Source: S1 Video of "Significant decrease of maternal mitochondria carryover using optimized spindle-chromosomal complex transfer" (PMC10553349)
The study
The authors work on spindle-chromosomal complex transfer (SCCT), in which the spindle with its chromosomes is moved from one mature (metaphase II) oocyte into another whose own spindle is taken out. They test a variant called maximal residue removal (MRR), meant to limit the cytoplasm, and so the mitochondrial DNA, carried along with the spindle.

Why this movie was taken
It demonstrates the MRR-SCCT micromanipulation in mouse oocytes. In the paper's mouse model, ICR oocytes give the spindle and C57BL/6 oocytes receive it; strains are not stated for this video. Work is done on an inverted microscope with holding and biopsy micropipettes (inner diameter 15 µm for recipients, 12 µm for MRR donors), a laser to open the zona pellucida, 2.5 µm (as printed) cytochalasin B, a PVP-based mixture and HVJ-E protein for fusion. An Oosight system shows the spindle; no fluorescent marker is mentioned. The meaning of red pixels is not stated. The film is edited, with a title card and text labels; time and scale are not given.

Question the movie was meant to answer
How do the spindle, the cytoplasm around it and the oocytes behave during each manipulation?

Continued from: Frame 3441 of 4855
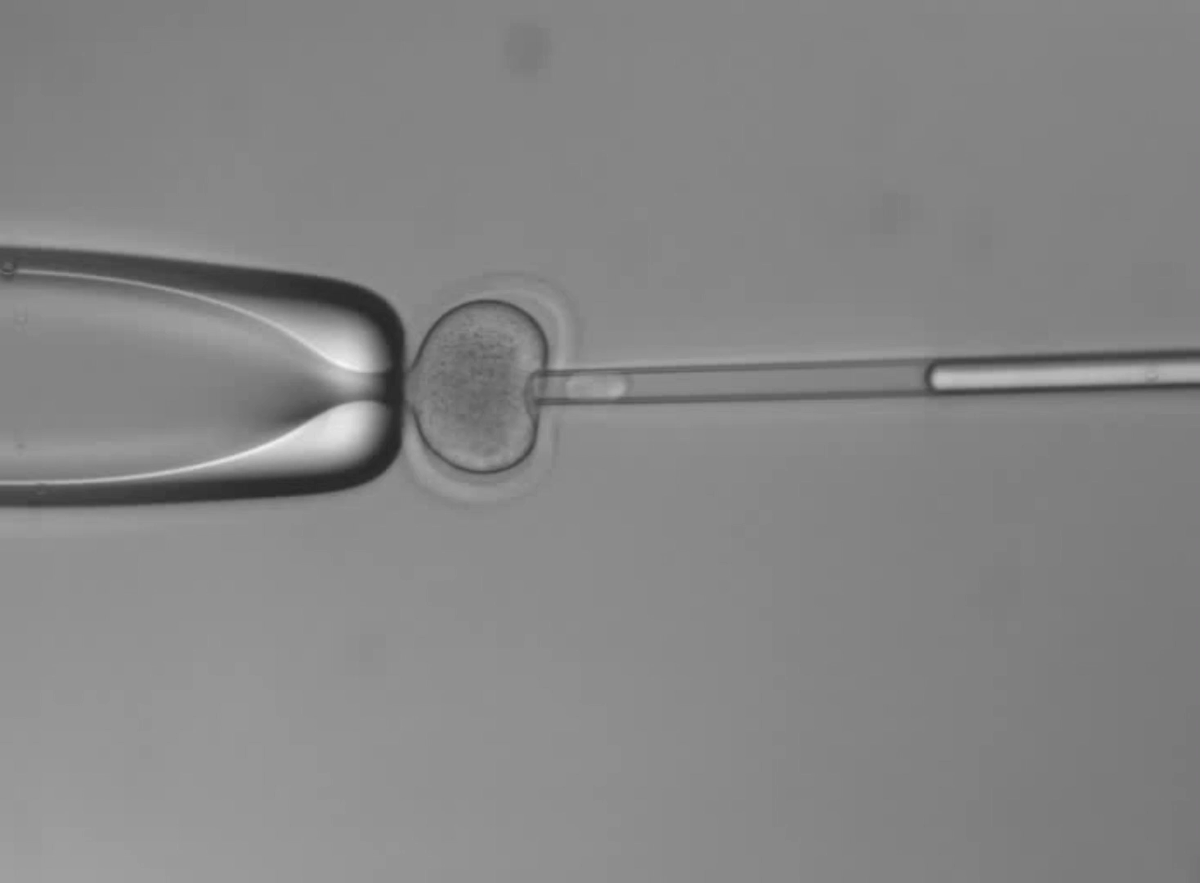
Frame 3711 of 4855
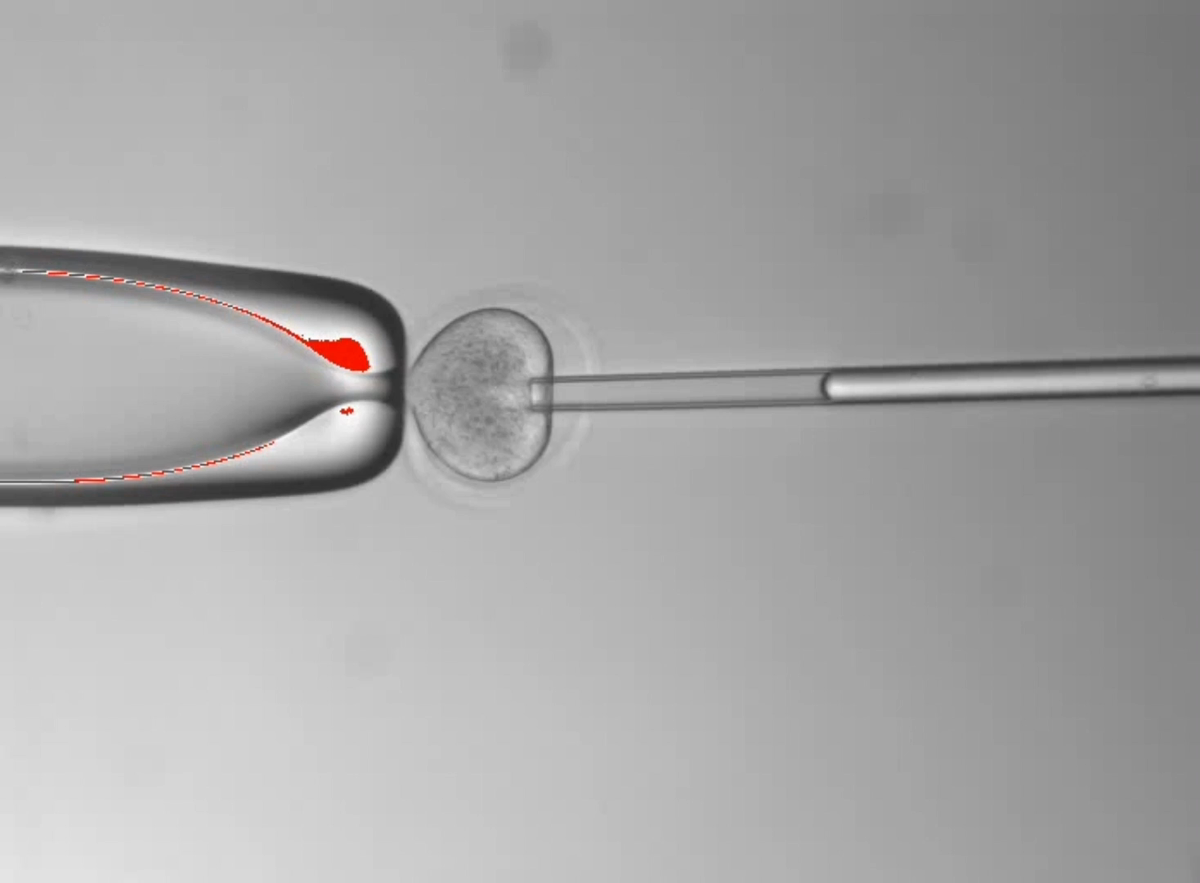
The karyoplast appears to have been placed against the recipient's oolemma, so the two membranes can now adhere. The pipette first drives the dent about halfway across the oocyte and holds it there; the cell bulges to either side without visible leakage. The fluid column then advances toward the mouth, further than the karyoplast's earlier distance from it, as the pipette backs partly out. The bore is now clear of the bright karyoplast, so it has probably been expelled into the pocket. A faint pale patch just ahead of the mouth may be the karyoplast, but it has no distinct outline.

The label claims full contact. A snug pocket would enlarge the shared surface, giving HVJ-E's HN more sialic acid to bind and its F protein closely apposed bilayers to merge. Lost contrast at the mouth is not evidence of fusion, which typically takes minutes. The oocyte partly regains its rounded outline as the pipette retreats, so its softened cortex still recoils.

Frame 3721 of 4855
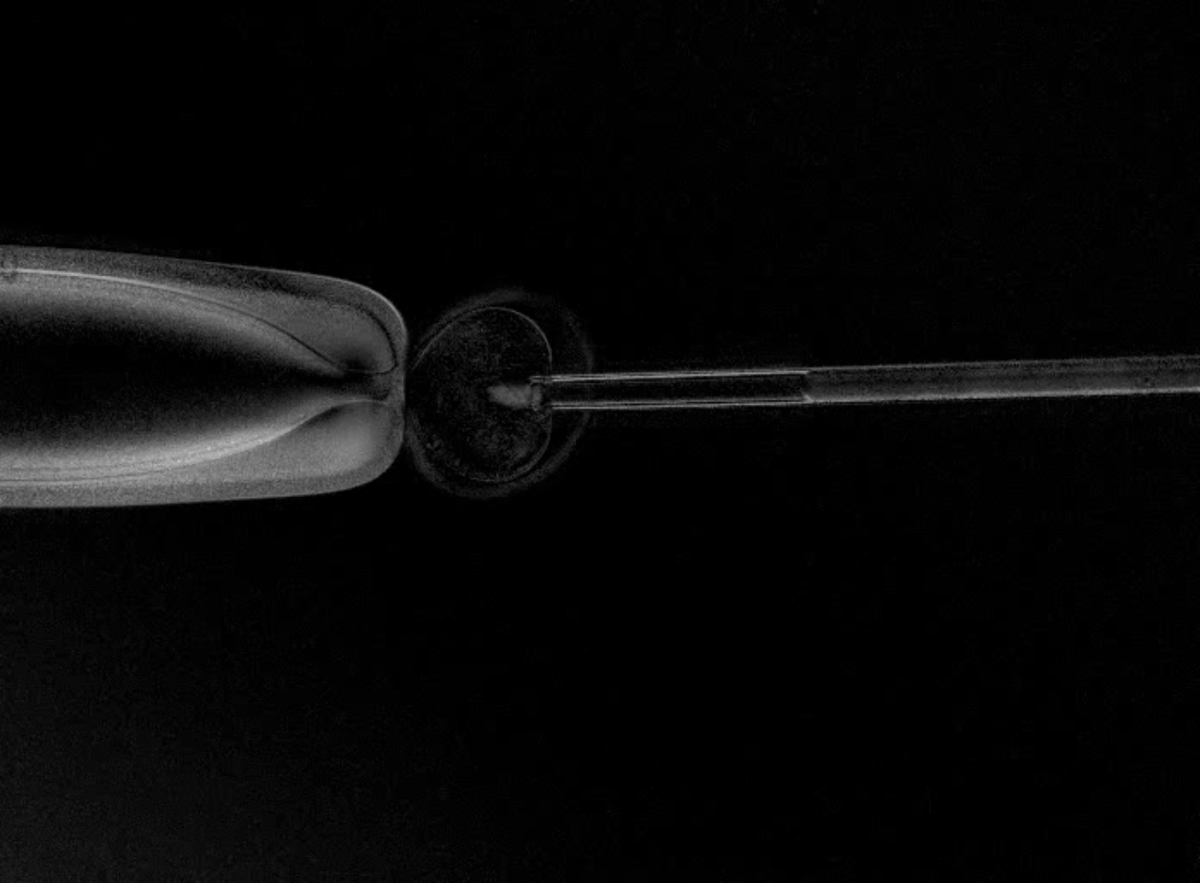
The karyoplast has been delivered into the recipient's membrane pocket, and its spindle is still assembled. In polarized light, a bright body lies just ahead of the pipette mouth, where brightfield showed only a faint pale patch, and the bore behind it is empty. This supports the earlier inference of expulsion. Its birefringence indicates that many spindle microtubules remain aligned after trimming, HVJ-E exposure and release. The signal is uneven and less cleanly oval than before; tilt, or edge signal from the folded oolemma and pipette mouth, could explain this, so some spindle distortion cannot be excluded.

No second spindle-like body stands out in the oocyte, which fits a recipient that has lost its own, although an unfavourably oriented spindle could be missed.

The oocyte keeps its indented outline, so the new signal comes from the switch in contrast rather than a sudden cellular change. The body lies within the cell's outline but probably still outside its cytoplasm, in the infolded pocket. Fusion is not shown.

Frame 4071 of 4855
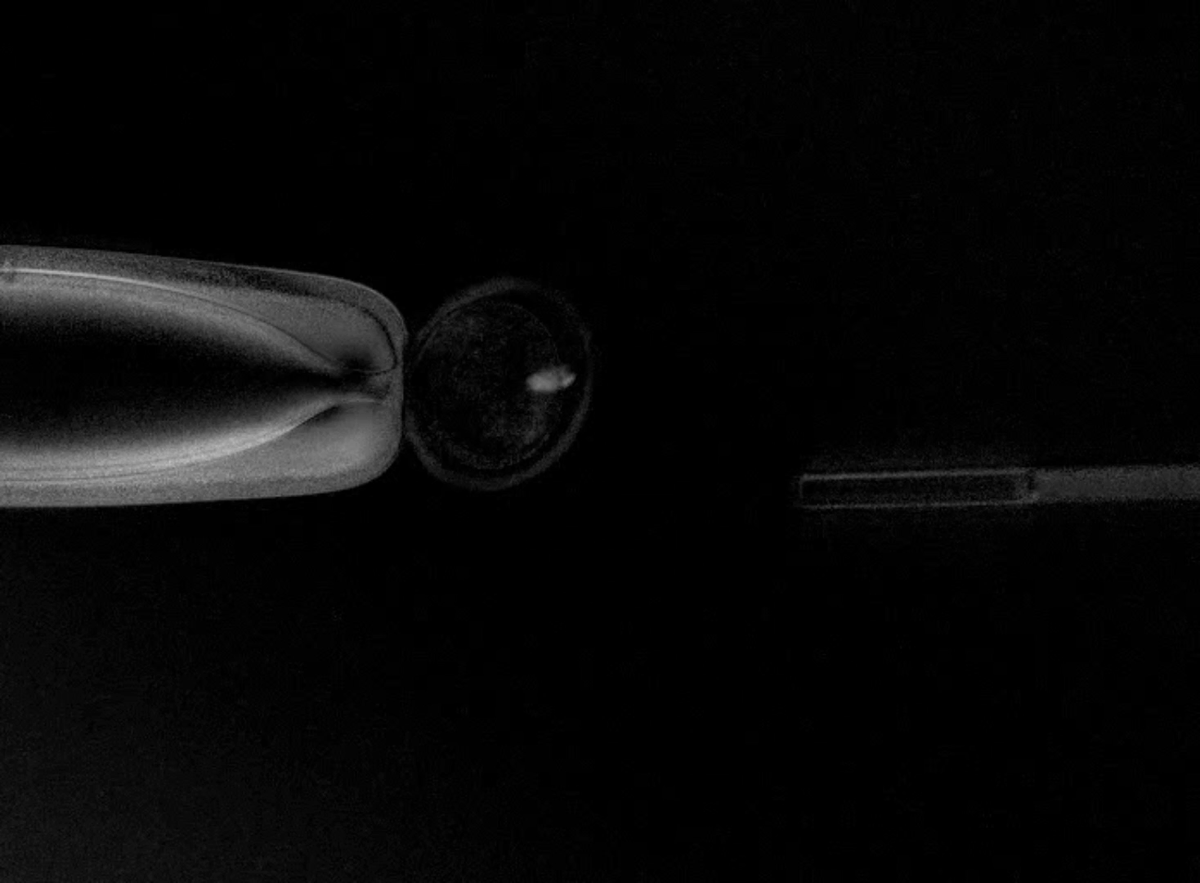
The karyoplast now stays with the recipient without support from the pipette. As the empty pipette withdraws, the kidney-shaped oocyte quickly becomes nearly round, so its softened cortex and membrane tension can still restore shape. The karyoplast moves outward with the rebounding oolemma rather than following the pipette or drifting free. This suggests that the surfaces adhere, probably through HVJ-E's HN protein binding sialic acid, although a residual membrane fold or the narrow perivitelline space could also hold it.

With the pocket relaxed, the spindle again appears as a compact bright oval. This supports the view that its earlier unevenness came largely from tilt or pocket edges, and indicates that many microtubules remain aligned.

The karyoplast does not hold still afterward. With the zona motionless and the pipette away, the spindle creeps outward by about a quarter of its own length, fast at first and then more slowly, and its bright part becomes narrower. A smaller bright knob, perhaps folded membrane or rim, emerges past the oolemma into the perivitelline space. The recovering cortex is probably pressing the piece out of its pocket. It therefore sits in a shallowing dimple, attached but not yet merged; fusion is not shown.

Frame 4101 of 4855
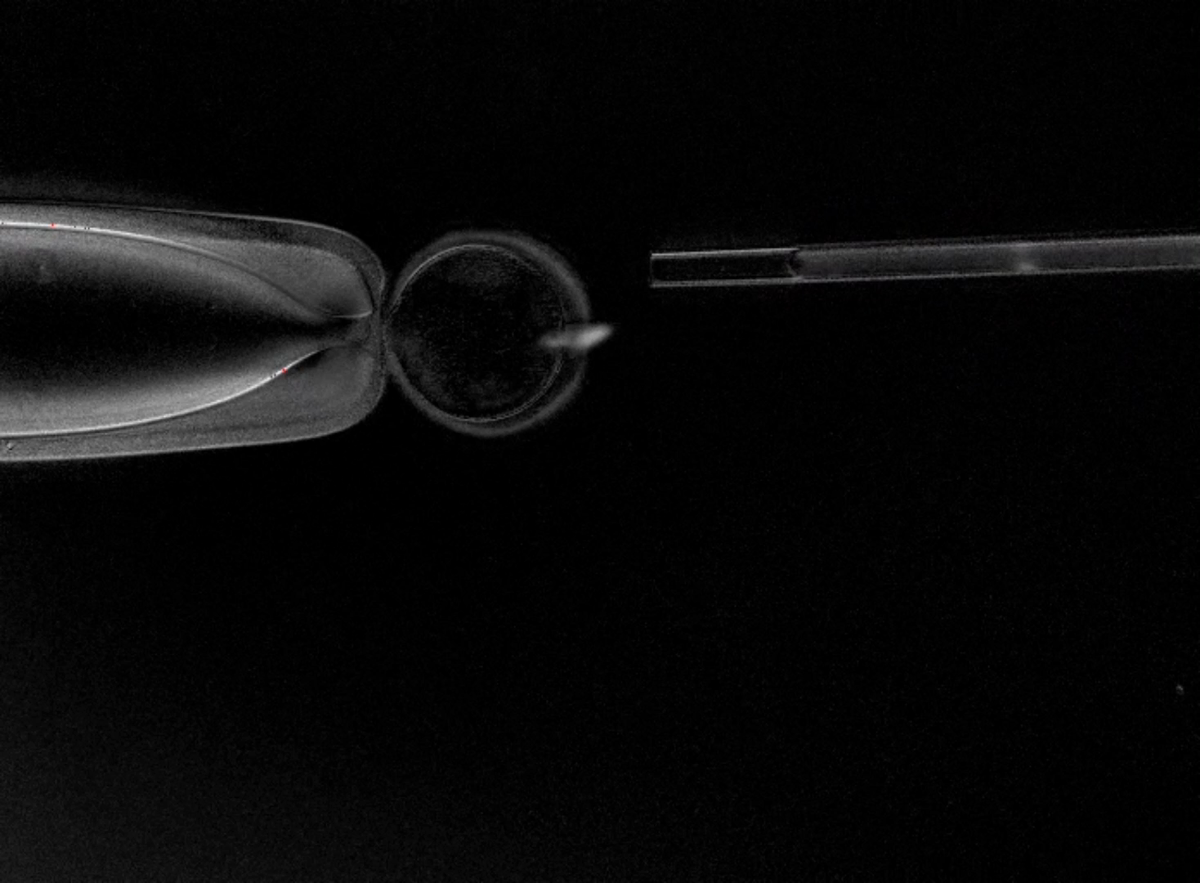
The first karyoplast stays adhered to its recipient and its spindle stays compact, with no sign of fusion before the film cuts away. The next view shows a more extreme state: a longer, spindle-like birefringent body straddles the cell edge. Its dim tapered inner end overlaps the oolemma, while its brighter part crosses the perivitelline space and reaches beyond the zona. A karyoplast pressed outward by the recovering oocyte, as it crept before the cut, could end up like this, lodged in the zona opening. The cut, changed oocyte position and rounder fit inside the zona mean this could equally be another oocyte, so the last part of the movement was not witnessed.

The body's taper probably reflects squeezing by the elastic zona, or an attached strand of membrane; anaphase elongation is less likely, since no two separating halves are seen. Its birefringence suggests that many microtubules remain aligned. With much of the body outside, only its inner end can touch the oolemma, so any HVJ-E fusion would have to start there. The pipette stands clear and empty near its mouth; a faint patch far up its bore is unidentified.

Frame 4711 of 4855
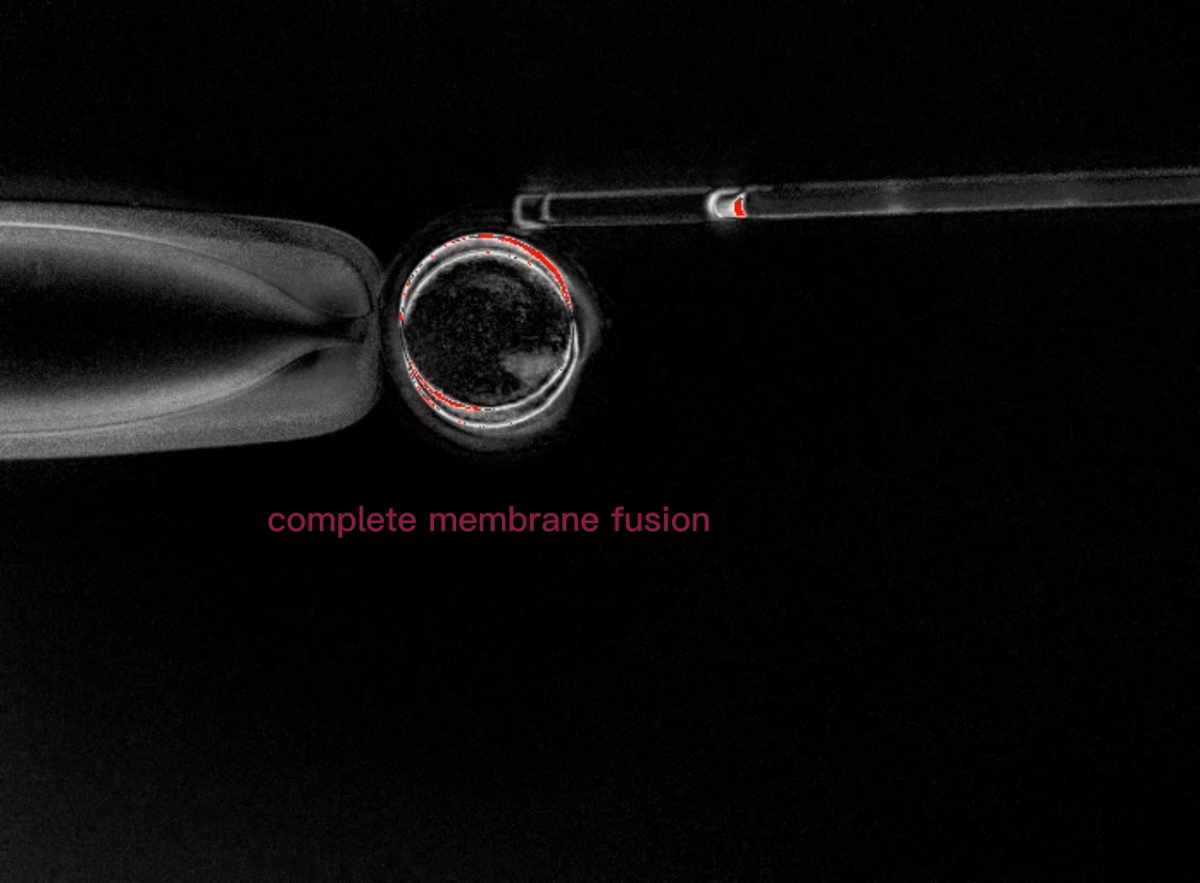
The recipient takes the karyoplast in, and membrane fusion is the best explanation. Across a series of short clips, the spindle moves inward through zona and oolemma by about one spindle length, tilting as it goes. It ends wholly inside the cell outline as a shorter, plumper oval set back from the edge. The pipette stays clear until this is complete, so it is not pushing. Because the movement appears as jumps between still clips, its true speed is unknown; in other mouse spindle transfers HVJ-E fusion took 10–20 minutes (PMC9648687).

HVJ-E's F protein probably opened a pore at the inner end, which then widened. Membrane tension in the small karyoplast, perhaps with squeezing by the zona, could drive its contents into the larger cell. Pulling by the ooplasm is another possibility: in fusions of mouse second polar bodies, ooplasm was inferred to draw in the donor cytoplasm (PMC10167372). The spindle's recovered oval supports earlier squeezing rather than anaphase, and its microtubules evidently remained aligned.

The "complete membrane fusion" label fits, but cytoplasmic mixing is not visible, and a deep membrane fold could look similar. The pipette then nudges the oocyte, which shifts and rounds up, and the spindle briefly looks dim and diffuse. Movement during capture and changed focus probably explain this, though some disassembly cannot be excluded.

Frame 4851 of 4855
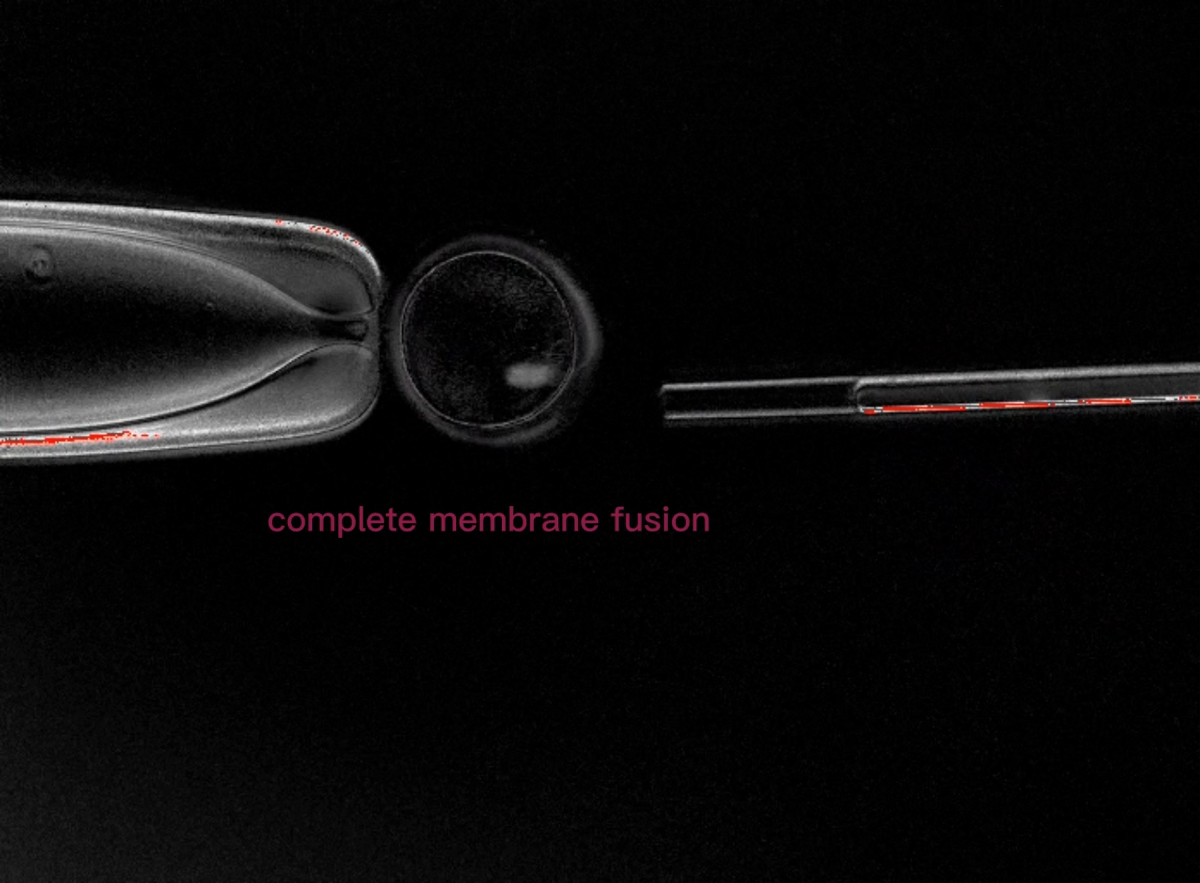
The transferred spindle rests assembled inside its new oocyte. It regains a compact bright oval as soon as the oocyte is still, then keeps its size and place to the end. The dim, diffuse look in my last note was therefore optical, not disassembly. No elongation or splitting is seen, so metaphase arrest appears to hold over this short, untimed stretch.

The oolemma runs as a smooth round line outside the spindle, with no remaining pocket or protruding karyoplast. That strengthens the case for fusion, although cytoplasmic continuity is still not shown directly. The empty pipette stands clear, so the spindle stays in place without it.

The spindle lies near the cortex but at roughly 45° to it, and somewhat deeper relative to the cell radius than the near-parallel native spindle seen first. Cytochalasin has probably left actin-based anchoring incomplete; recovery normally needs washout. Its apparent angle also shifted while the oocyte was being nudged, so rolling of the cell affects what is seen in this plane. Chromosome alignment, mitochondrial carryover and developmental competence cannot be judged from this final view.

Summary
The mouse MII oocyte keeps its condensed chromosomes on a cortical spindle with no nuclear envelope, so spindle and cytoplasm can be separated. Real time is not given; the film is cut and probably shows several oocytes.

- Frames 11–91: an intact spindle lies nearly parallel to the cortex.
- By 721: in the segment labelled ICSI, oocyte and spindle survive deep deformation and needle passage; material runs down the needle into the cell, and a possible sperm head shows briefly.
- By 1331: a recipient loses its spindle in a pinched-off lobe; a line across mid-spindle probably marks the metaphase plate.
- By 1721: a donor spindle leaves in a narrower lobe, probably because cytochalasin has weakened cortical actin.
- By 2341: swings in the PVP mixture shear off cytoplasm on one side, and the karyoplast is expelled and turned.
- By 2951: it is drawn back spindle first and its other side is trimmed.
- By 3411: two rounded granular fragments lie beside it; it is then exposed to HVJ-E.
- 3441–3711: it is carried into an oolemmal pocket and probably expelled there.
- By 4071: it stays attached as the pipette withdraws, but creeps outward.
- 4101–4711: in a possibly different oocyte, a protruding spindle moves inward, probably through fusion.
- By 4851: the spindle rests assembled inside a round oocyte.

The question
The movie answers the question partly. Spindle behaviour is clearest: it stays birefringent, without visible anaphase, through injection (640–685), aspiration (820–1721), trimming (1873–2981), placement (3721–4071) and entry (4101–4851). It is squeezed and stretched at times, but recovers its oval. A metaphase plate is seen only in the discarded recipient spindle (820–910); alignment in the transferred one is not resolved.

The oocytes indent, stretch and regain rounded shapes without visible leakage (289–685, 874–910, 3441–4071). The karyoplast shrinks from about three spindle lengths to little more than one (1731–3043), while its residues round up as granular spheres. Mitochondria are not labelled, so carryover is not measured. In other work, mouse oocytes in more than 1 µg/ml cytochalasin B gathered mitochondria in a more aggregated pattern around the chromosomes (PMC9648687), so even a thin rim could matter. Fusion is well supported by inward movement and a smooth final oolemma (4101–4851), although cytoplasmic mixing is not shown. The cuts prevent following one complex throughout, and development is not tested.

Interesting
1. The karyoplast first creeps outward (3844–4071), whereas the later one moves inward and becomes plumper with the pipette clear (4101–4600). Before fusion the recovering cortex may push it out; after fusion membrane tension, zona squeezing or pull by the ooplasm may draw it in. Both directions are clear, the causes uncertain, and these may be two pairs. A cytoplasmic dye in the karyoplast would time pore opening; zona-free pairs and altered membrane tension would separate the forces.

2. The transferred spindle ends at about 45° to the cortex and rather deep (4851), whereas the first native spindle lay nearly parallel (11–91). Cytochalasin may have left anchoring incomplete, the spindle may keep its delivery angle, or the nudged oocyte may have rolled. I am moderately sure of the angle in this plane, but not of the cause. Three-dimensional imaging of spindle and actin after washout, with sham-treated controls, would test this.

3. The discarded karyoplast stays sausage-shaped (991–1171), while its parent oocyte and the spindle-free fragments trimmed from the donor karyoplast round up (2989–3043). Weak cortical recoil alone may not explain this; the spindle may act as a stiff rod, or the lobe may carry excess membrane. The contrast is fairly clear, but in one example. Depolymerising the spindle, and comparing lobes with and without spindles, would distinguish these.

